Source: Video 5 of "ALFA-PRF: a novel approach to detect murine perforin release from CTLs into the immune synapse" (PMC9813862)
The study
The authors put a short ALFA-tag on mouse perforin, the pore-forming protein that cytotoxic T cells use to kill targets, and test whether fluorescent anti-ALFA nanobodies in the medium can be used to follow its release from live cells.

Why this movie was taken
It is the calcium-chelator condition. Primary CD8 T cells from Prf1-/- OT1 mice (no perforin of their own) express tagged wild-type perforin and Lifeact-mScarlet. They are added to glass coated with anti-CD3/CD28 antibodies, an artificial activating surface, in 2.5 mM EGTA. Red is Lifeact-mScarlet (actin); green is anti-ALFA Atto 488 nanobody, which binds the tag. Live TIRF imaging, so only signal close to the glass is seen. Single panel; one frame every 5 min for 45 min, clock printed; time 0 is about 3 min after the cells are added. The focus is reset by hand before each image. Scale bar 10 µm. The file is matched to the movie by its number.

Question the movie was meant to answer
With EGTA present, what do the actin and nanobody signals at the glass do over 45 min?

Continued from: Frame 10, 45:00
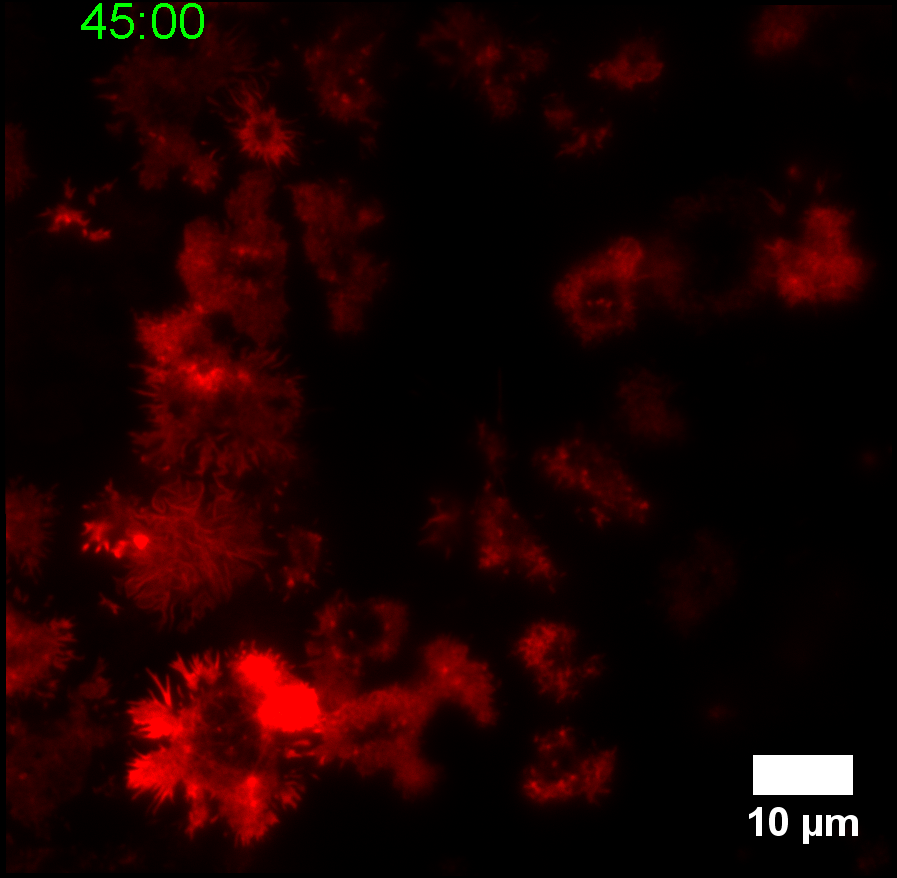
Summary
Cytotoxic T cells kill by spreading on a target, clearing actin from the contact centre and fusing perforin granules there, a step that normally depends on calcium entry. Here the antibody coat engages the receptors while EGTA removes external calcium. Lifeact shows that the cytoskeletal steps went ahead: one cell had an actin ring at 00:00 that had filled by 05:00, and many had spread by 10:00, some with cleared centres. From 15:00, contacts increasingly alternated between smooth sheets, rings and radial fringes as edges withdrew and regrew. One ring broke into lobes at 25:00, re-formed by 35:00 and had largely refilled by 40:00. The brightest cell showed only small thin patches before opening its centre widely between 30:00 and 40:00, and kept it clear at 45:00. By then many contacts were smaller, patchier or dimmer, but Lifeact dims to a similar degree in the matched movie without EGTA, so brightness loss is probably bleaching or focus. No convincing nanobody capture appeared beneath any cell, probably because granules did not fuse.

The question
Actin forms spread contacts, rings and cleared centres, then keeps remodelling, with much fringing and partial withdrawal late on. Nanobody shows no detectable accumulation under cells: the early puncta lie on bare glass, and sparse speckle stays on saturated Lifeact and keeps no fixed pattern, probably as bleed-through or noise. The movie answers the descriptive question clearly: 00:00 and 10:00 show spreading and clearing, 25:00 fringing and break-up, and 35:00 and 45:00 wide clearings without nanobody. The paper's matched movie without EGTA supplies the comparison: nanobody clusters form largely in actin-poor centres, several by 10:00, and persist to 45:00, while empty-vector cells clear actin without capturing any. The mechanism is answered only partly. Weak signal could fall below the display range, and perforin needs calcium to bind membrane (PMC10400287), so blocked release and poor retention remain unseparated.

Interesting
Lobed contact: one cell's ring became smooth lobes at 25:00 and a ring again by 35:00. This could be reversible blebbing or uneven adhesion. The shape change is certain, the cause is not. Fast TIRF with a membrane dye, with and without myosin inhibition, would test it.

Late clearing: the first cell was clear at 00:00 but refilled by 05:00 and never clearly reopened, whereas the brightest opened widely only after 30:00. Clearing may be timed by each cell's state, or high Lifeact may slow actin turnover; saturation could also have hidden earlier partial clearing. Early refilling also occurs in an empty-vector cell, so it need not reflect chelation. My confidence in a cause is low. Compare sorted Lifeact levels and another actin reporter, with a calcium dye.

Adherent remnants: beside the first cell, a fringed contact at 25:00 was reduced to actin patches by 35:00, and one group kept nearly the same form at 45:00. The cell may have left attached fragments, or lifted while staying tethered. I am moderately confident that these patches persist, but unsure which explanation holds. Volumetric imaging with a membrane label would distinguish them.

